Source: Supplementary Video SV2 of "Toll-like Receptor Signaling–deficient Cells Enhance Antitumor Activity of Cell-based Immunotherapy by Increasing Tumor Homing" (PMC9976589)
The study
The authors use mouse mesenchymal stromal cells (MSCs) as carriers for an oncolytic adenovirus (ICOVIR-5), and compare wild-type carriers with carriers lacking parts of Toll-like receptor signalling, in culture and in tumour-bearing mice.

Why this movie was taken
It is part of an in vitro gap (wound healing) assay. MSCs from the fat tissue of TLR4-knockout mice were infected with the adenovirus and seeded (35,000 cells) in one well of a two-well silicone insert; CMT64 mouse lung carcinoma cells (75,000) were seeded in the other as the stimulus. After 24 h the insert was removed, leaving a cell-free gap, and the cells were monitored for 24 h. Single panel, transmitted-light grey image with no fluorescent marker: CMT64 cells on the left, MSCs on the right. Coloured dots and lines are manual tracks (ImageJ) of individual MSCs, added afterwards; colours only tell cells apart. No clock or scale bar is visible; the frame interval is not stated. Companion movies show wild-type and MyD88-knockout MSCs.

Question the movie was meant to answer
How do virus-loaded TLR4-knockout MSCs move, if at all, when CMT64 tumour cells lie across a gap, in terms of direction, distance and speed?

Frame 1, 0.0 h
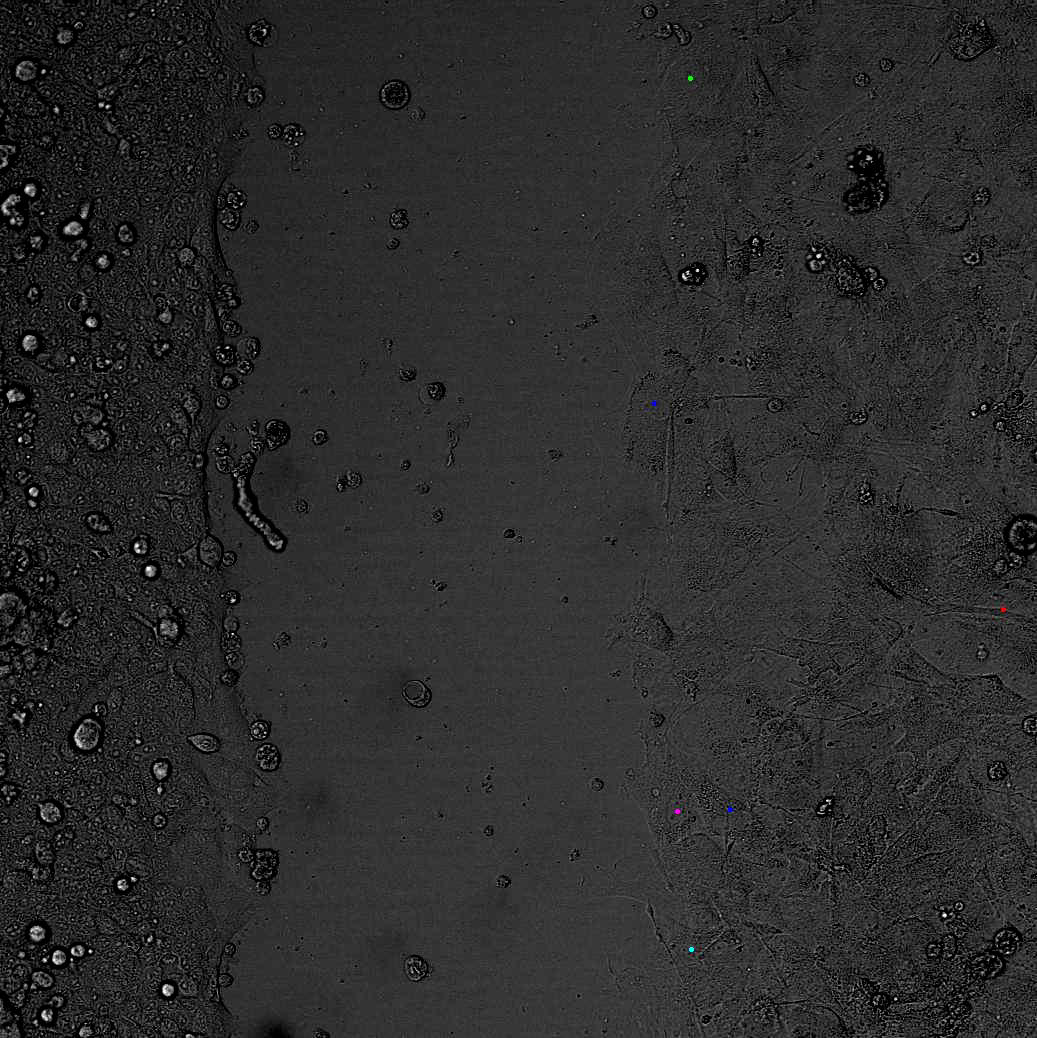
Two cell populations face each other across bare substrate, and the question is whether the carriers will cross toward the tumour. The CMT64 carcinoma cells form a crowded epithelial sheet of small, tightly packed cells, with many rounded cells on top and along its margin that could be dividing, dying or loosely attached. The TLR4-knockout MSCs are much larger and so thinly spread that they barely contrast with the substrate; granular cell bodies and long straight striations, probably stress fibres or cell borders, reveal them.

In other work, MSCs migrate toward tumour-derived chemokines and growth factors by extending lamellipodia, gripping through integrins and contracting the rear. TLR4 senses microbial products and molecules released by damaged cells, signalling through MyD88 and TRIF. Its loss leaves other TLRs able to use MyD88, so the test is whether TLR4 itself shapes migration.

The gap is still open, holding only scattered rounded cells and fragments, probably shed when the insert was lifted. A few MSCs at the margin already extend thin processes into it. Six MSCs are marked, most near that margin and one well behind, but no paths exist yet. Infection cannot be seen here, and a free edge alone can also draw cells forward.

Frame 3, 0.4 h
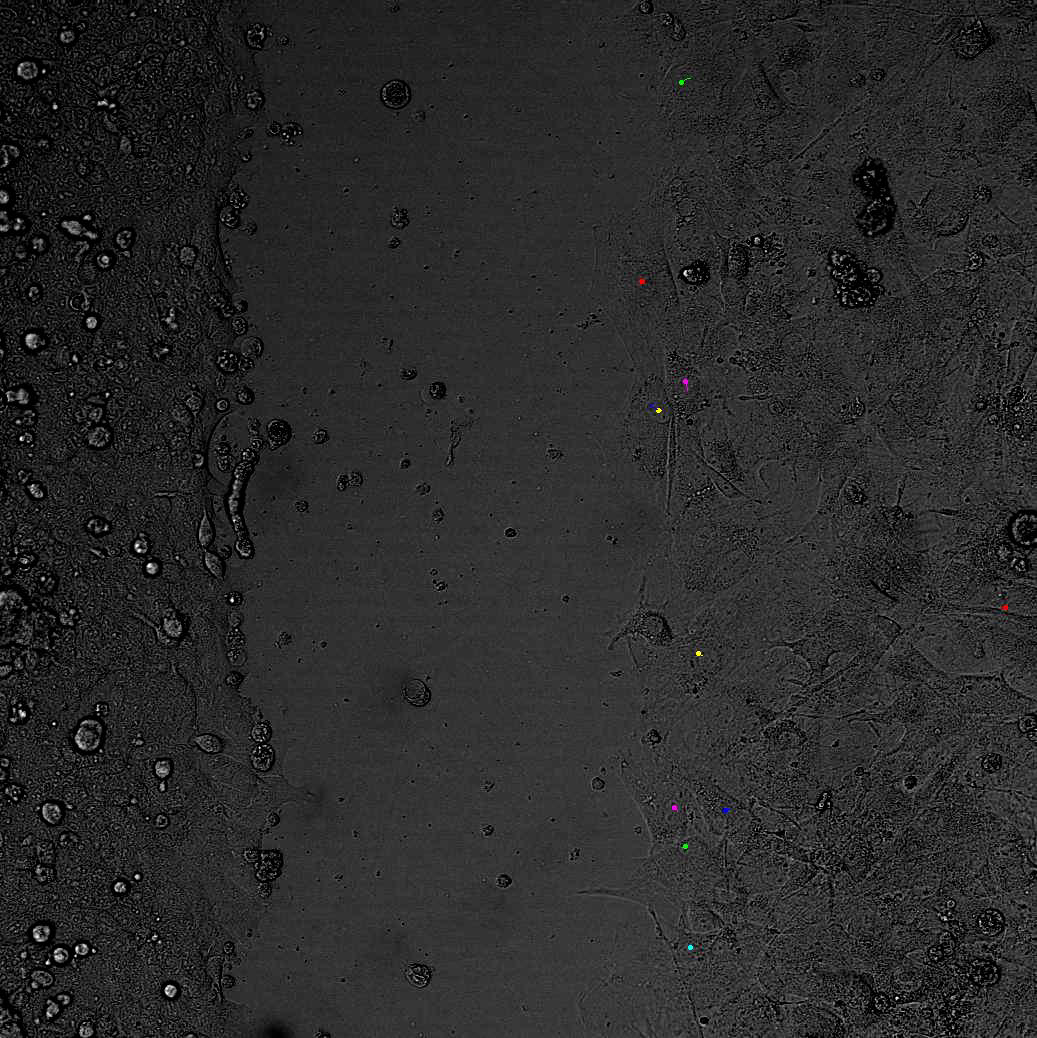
The TLR4-knockout MSCs at the free edge are probing the gap before their bodies commit to it. One cell near the lower margin has pushed its thin process further toward the tumour side, and the granular cell midway along the edge now holds several pointed arms. Elsewhere the margin curves inward between anchored corners, as expected where actomyosin pulls a thin lamella taut between adhesions, though sharper focus may exaggerate these outlines.

Cell bodies lag behind. The new short tracks show the uppermost marked cell shifting a little toward the gap, others barely moving or sliding along the edge, and the rear cell staying almost put. Protrusion probably leads because actin extends quickly, whereas moving the nucleus requires new adhesions and release of the rear.

CMT64 cells have also sent a thin process into the gap, so edge-driven spreading is not unique to the carriers. Attraction to the tumour cannot yet be separated from the pull of open space.

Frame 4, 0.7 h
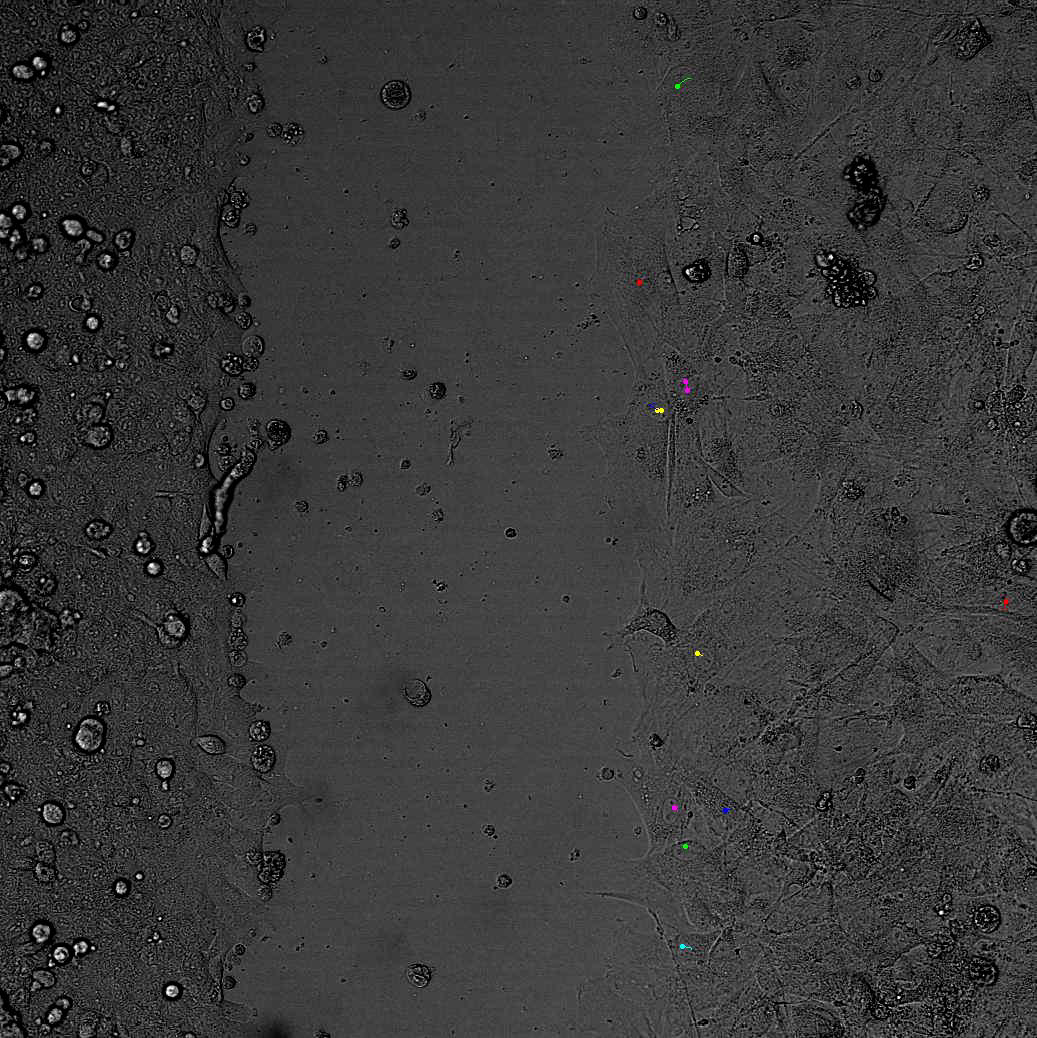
The TLR4-knockout MSCs are still testing the gap, and their protrusions are not yet stable. The granular cell midway along the edge has drawn in its tumour-facing arm and pulled its body into a compact arc between the remaining anchors. The long process near the lower margin has stopped advancing. Probably some new adhesions failed to mature, so myosin contraction pulled the arms back. Above that process, an MSC holds a broad, taut, concave edge, suggesting firmer anchorage.

Body movement is small and uneven. The lowest tracked cell and the uppermost one move slightly gapward, but most others barely shift, and the rear cell drifts along the sheet. Doubled markers near the middle make those positions ambiguous, and no division is evident there.

The CMT64 margin has not clearly advanced; its clumped strand has swung back against the sheet, as loosely attached material would. Occasional gapward steps cannot yet show chemotaxis.

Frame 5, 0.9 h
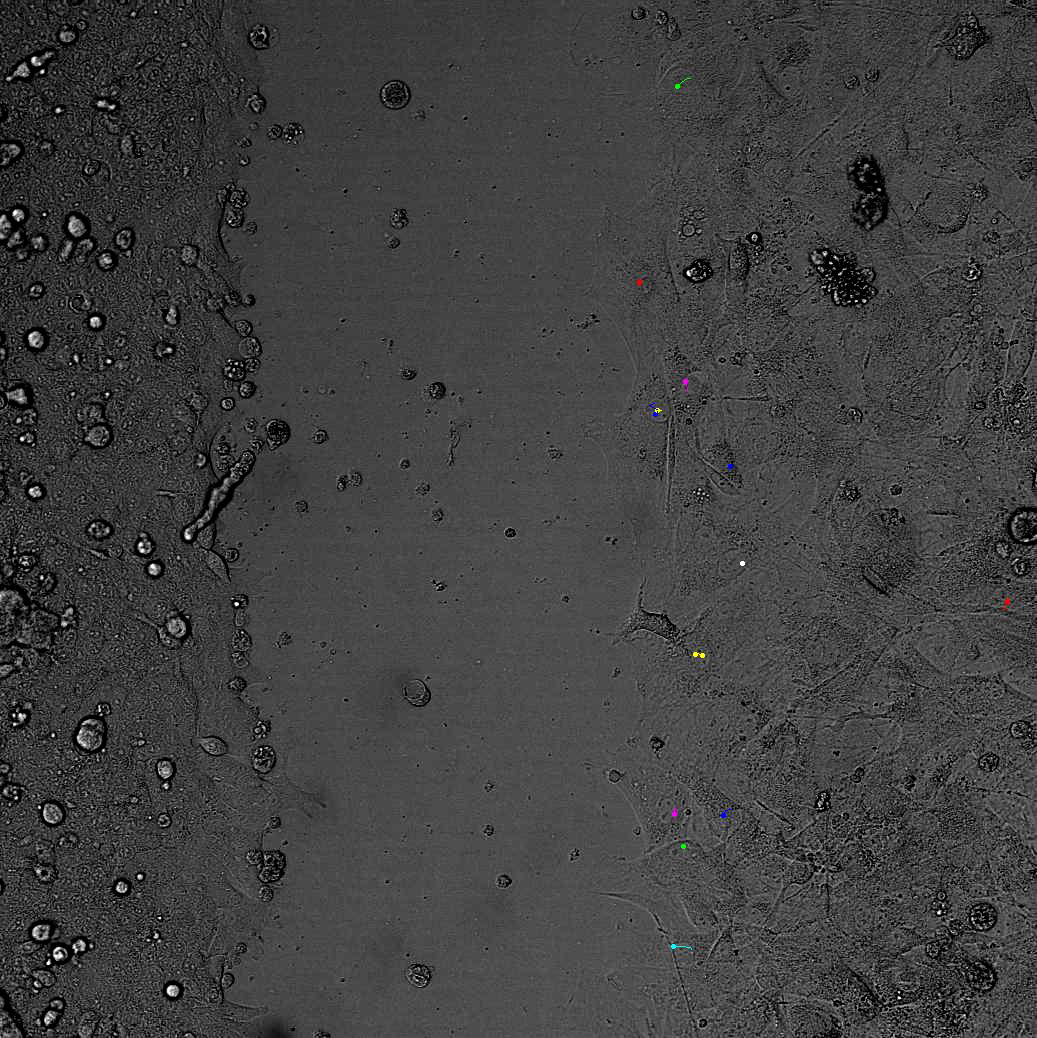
The TLR4-knockout MSCs are mostly holding position, and only one tracked cell keeps moving its body toward the gap. In that lowest cell, the body creeps gapward again while the tip of the long process just above it draws back slightly. If both belong to the same cell, actomyosin is probably shortening the process and pulling the body forward against its remaining adhesions, but the outlines are too faint to be sure.

The granular edge cell keeps its compact arc and anchored points, so its earlier retraction has not led to a new advance. The other edge cells and the rear cell barely shift, and the two newly marked cells behind the margin have no path yet.

On the tumour side, a CMT64 cell shows a fan-shaped lamella in the gap, though clearer focus may account for part of that. The gap has not measurably narrowed, and one persistent mover is too little to show attraction to the tumour.

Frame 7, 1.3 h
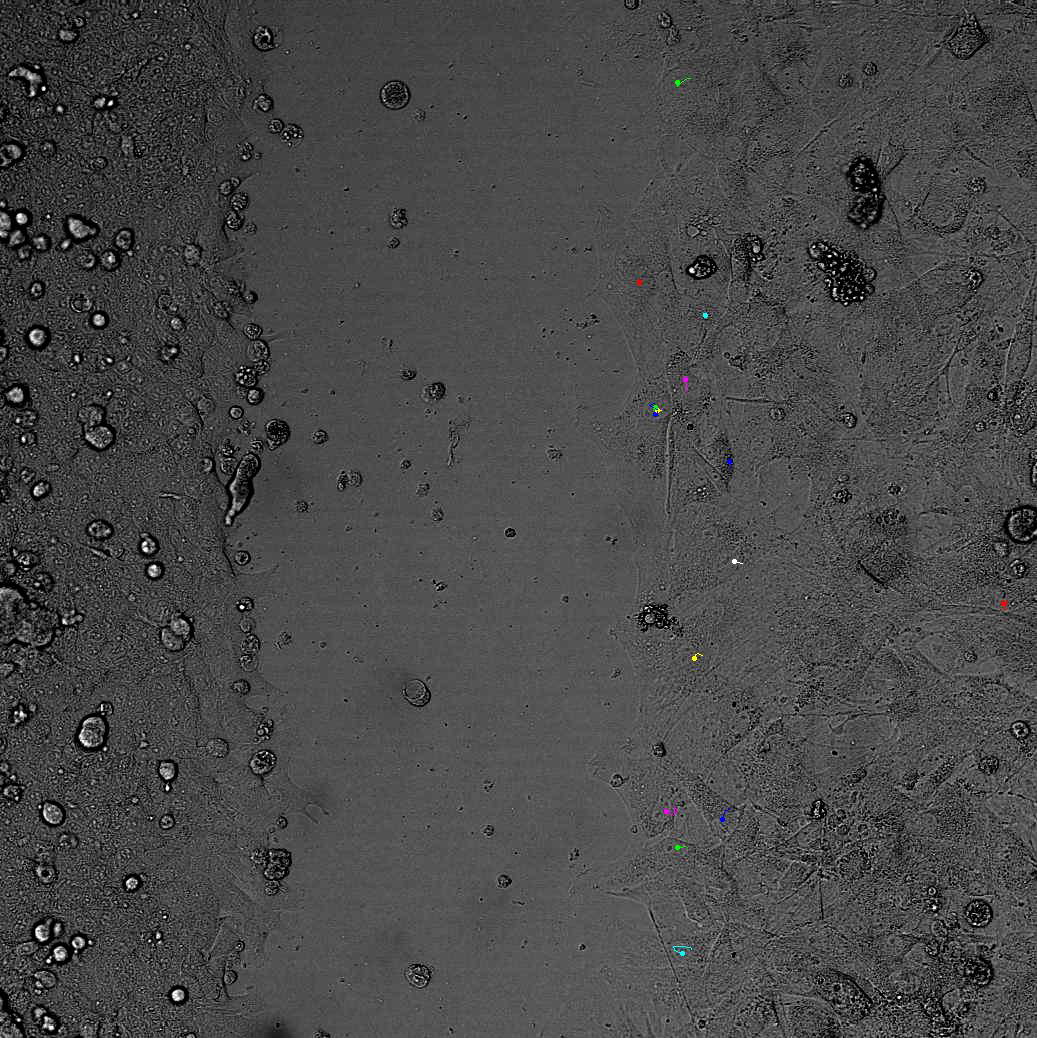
The granular TLR4-knockout MSC at the edge has abandoned spreading and is probably dying. It first withdrew its pointed arms and rounded into a compact body, then broke up into a knobbly cluster with small blebs, all within about 0.4 h. Rounding followed by blebbing fits apoptosis, in which caspase-activated ROCK drives cortical contraction. Mitotic rounding is less likely without a visible division. Viral lysis is also unlikely: in other work, mouse fat-derived MSCs took up adenovirus but did not amplify ICOVIR-5 or show its cytopathic effect (PMC5542197). The earlier retraction I read as failed probing was therefore probably the start of detachment.

The lowest tracked MSC has turned back from the gap, so its persistence was short-lived. Meanwhile, several neighbours, including two above it and one behind the mid-margin, take small gapward steps; others stay nearly still.

CMT64 cells show thin lamellae at several margin sites, though sharper focus may help reveal them, and their bright strand has shortened. Slow, reversible steps still give no clear sign of directed migration.

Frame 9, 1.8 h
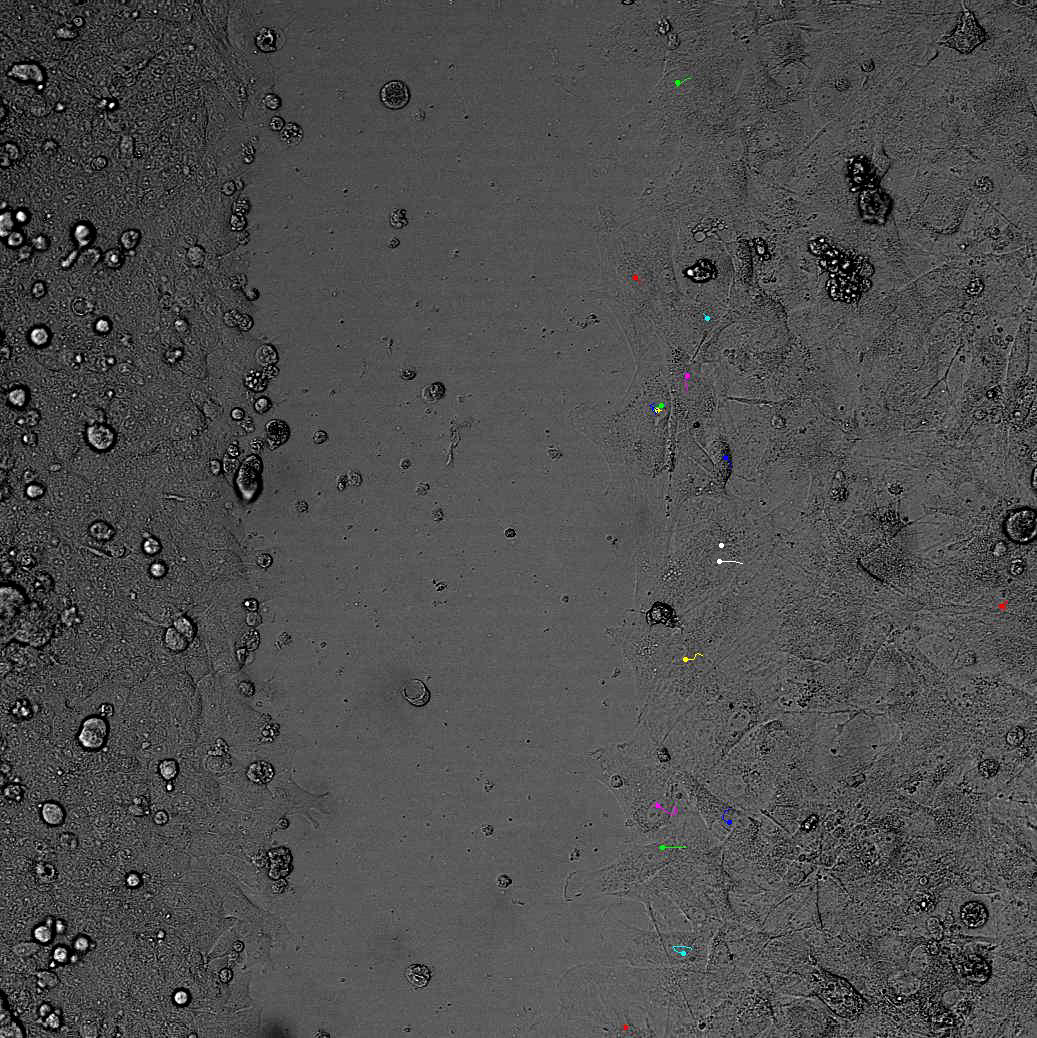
Several edge TLR4-knockout MSCs now move their bodies gapward, and in one the front advances too. Near the lower margin, the process that had stalled now ends in a broad, rounded lobe reaching further into the gap, while the tracked body behind it makes one of the largest steps. Actin assembly is probably spreading a lamellipodium that grips the substrate, letting myosin pull the body after it. Because the lowest tracked cell stays put, the process probably belongs to this neighbour, contrary to my 0.9 h suggestion.

Three tracked MSCs further up the margin also step gapward. The upper group barely moves and one lower cell drifts back, so the response is not uniform.

The blebbing MSC contracts into a compact ball without respreading, supporting death. CMT64 cells also extend a fingered lamella, while their bright strand rounds up. These MSC steps fit attraction, but also simple release into free space.

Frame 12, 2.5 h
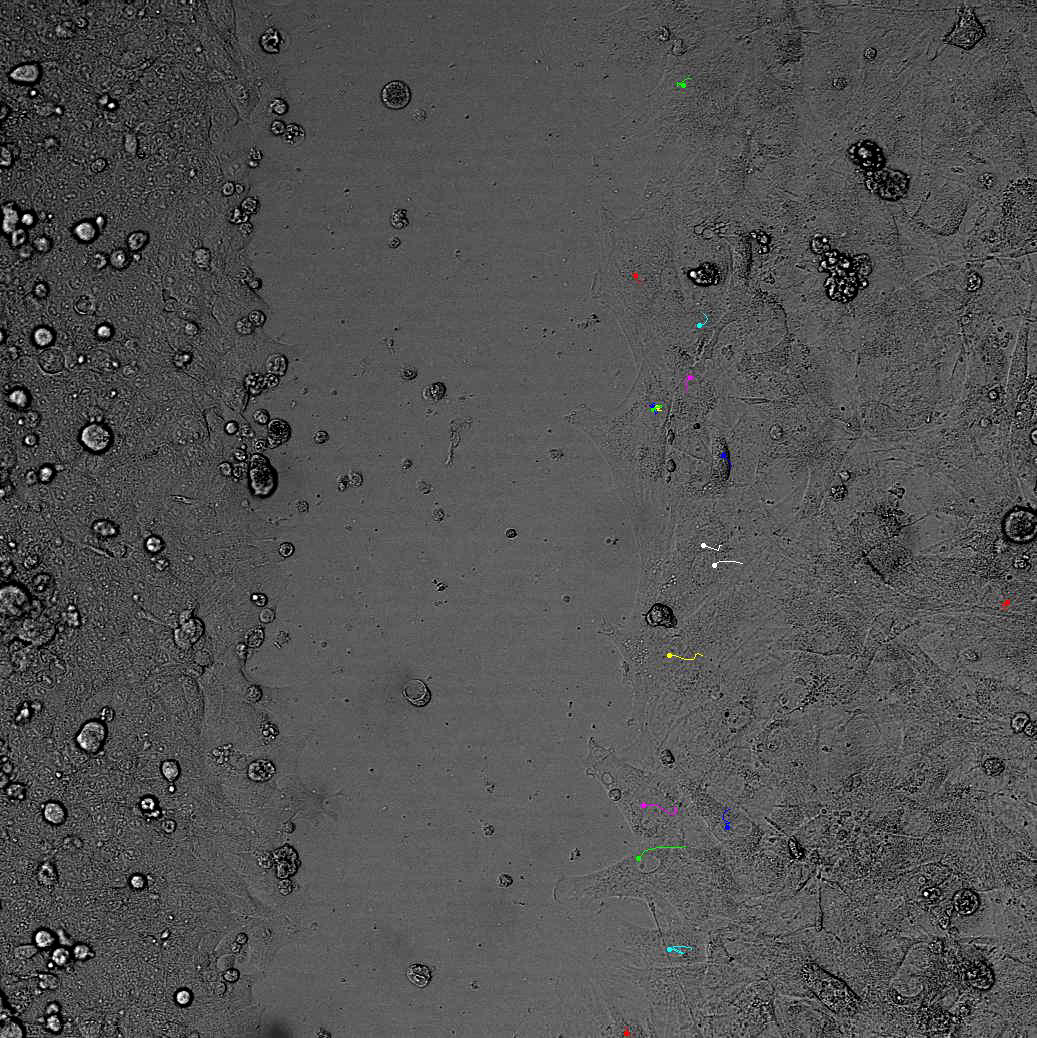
A subset of edge TLR4-knockout MSCs has entered sustained gapward movement, concentrated along the lower half of the margin. The cell behind the broad lobe keeps travelling, and its body advances more than its front, so it is probably gripping with the lobe while myosin contraction hauls the nucleus forward. Several neighbours, including the lowest fully visible tracked cell, also step gapward. The uppermost cell drifts back, while the mid-margin group and rear cell hardly move. Position at the edge therefore does not by itself ensure migration.

A slender, granular MSC beside the mid-margin group pinches into separate rounded pieces between about 2.0 and 2.5 h. Blebs that separate without respreading suggest that the cell, or at least that process, is dying; the images do not report why. The edge MSC that blebbed earlier stays a compact ball.

CMT64 cells now advance too, as rounded cells riding their margin are displaced into the gap while debris there stays put. Both populations are closing it, so free space remains as good an explanation as attraction.

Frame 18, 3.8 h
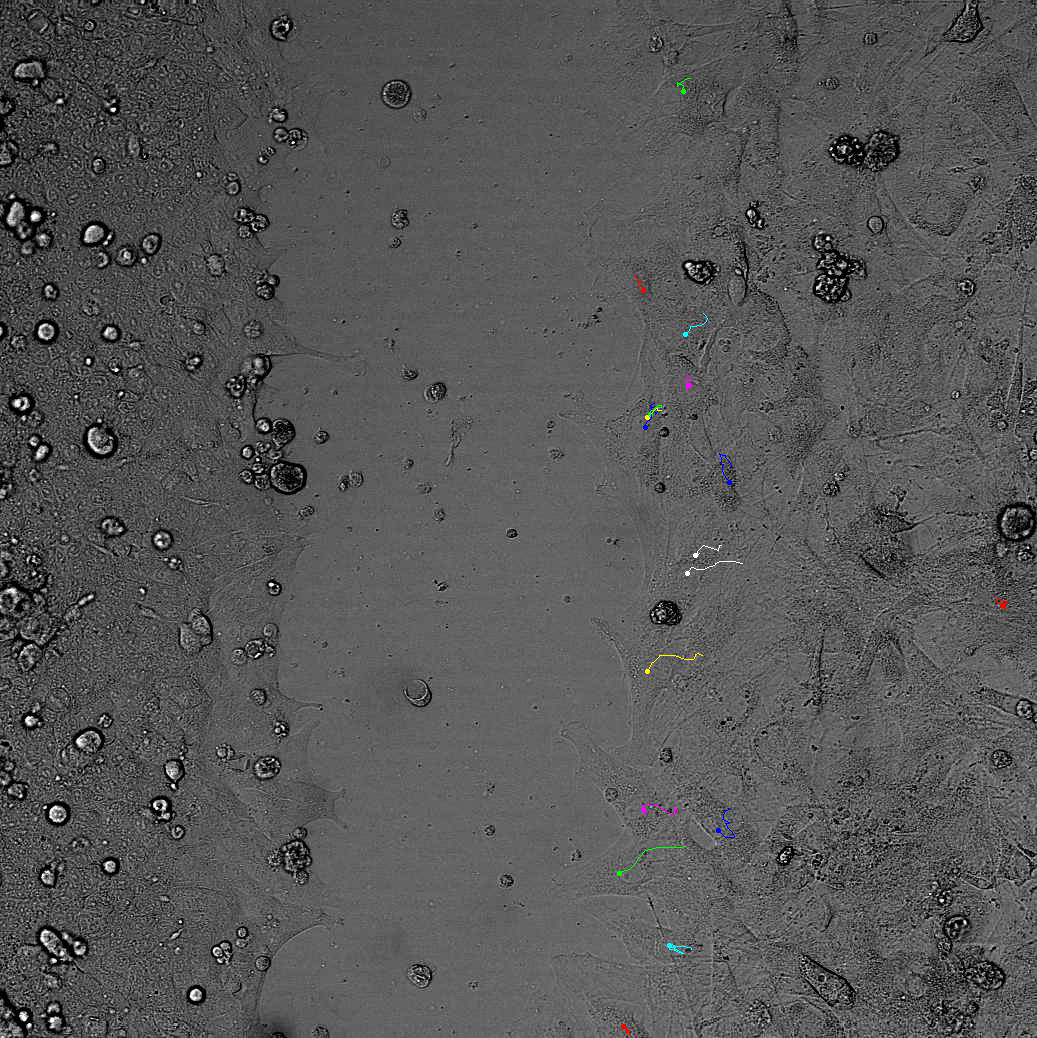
Gapward movement in the TLR4-knockout MSCs continues as a stop-and-go cycle confined to part of the margin. Three tracked cells along its lower half advance furthest. One of them is the cell behind the broad lobe, whose body again closes on a nearly stationary front. Just above it, the neighbour does the reverse, extending its pointed process while its body stalls. Actin-driven extension and myosin-driven hauling of the body are therefore probably out of phase between cells.

Further up, one cell turns gapward, but the group at the mid-margin mostly slides along the edge, and the uppermost and rear cells hardly move. The pieces of the MSC that pinched apart stay rounded, consistent with death.

CMT64 cells now advance clearly, sending out broad, spiky lamellae and one long process while cells riding the margin shift with it and gap debris stays put. Both populations are crawling, so mutual attraction and release into free space remain equally plausible.

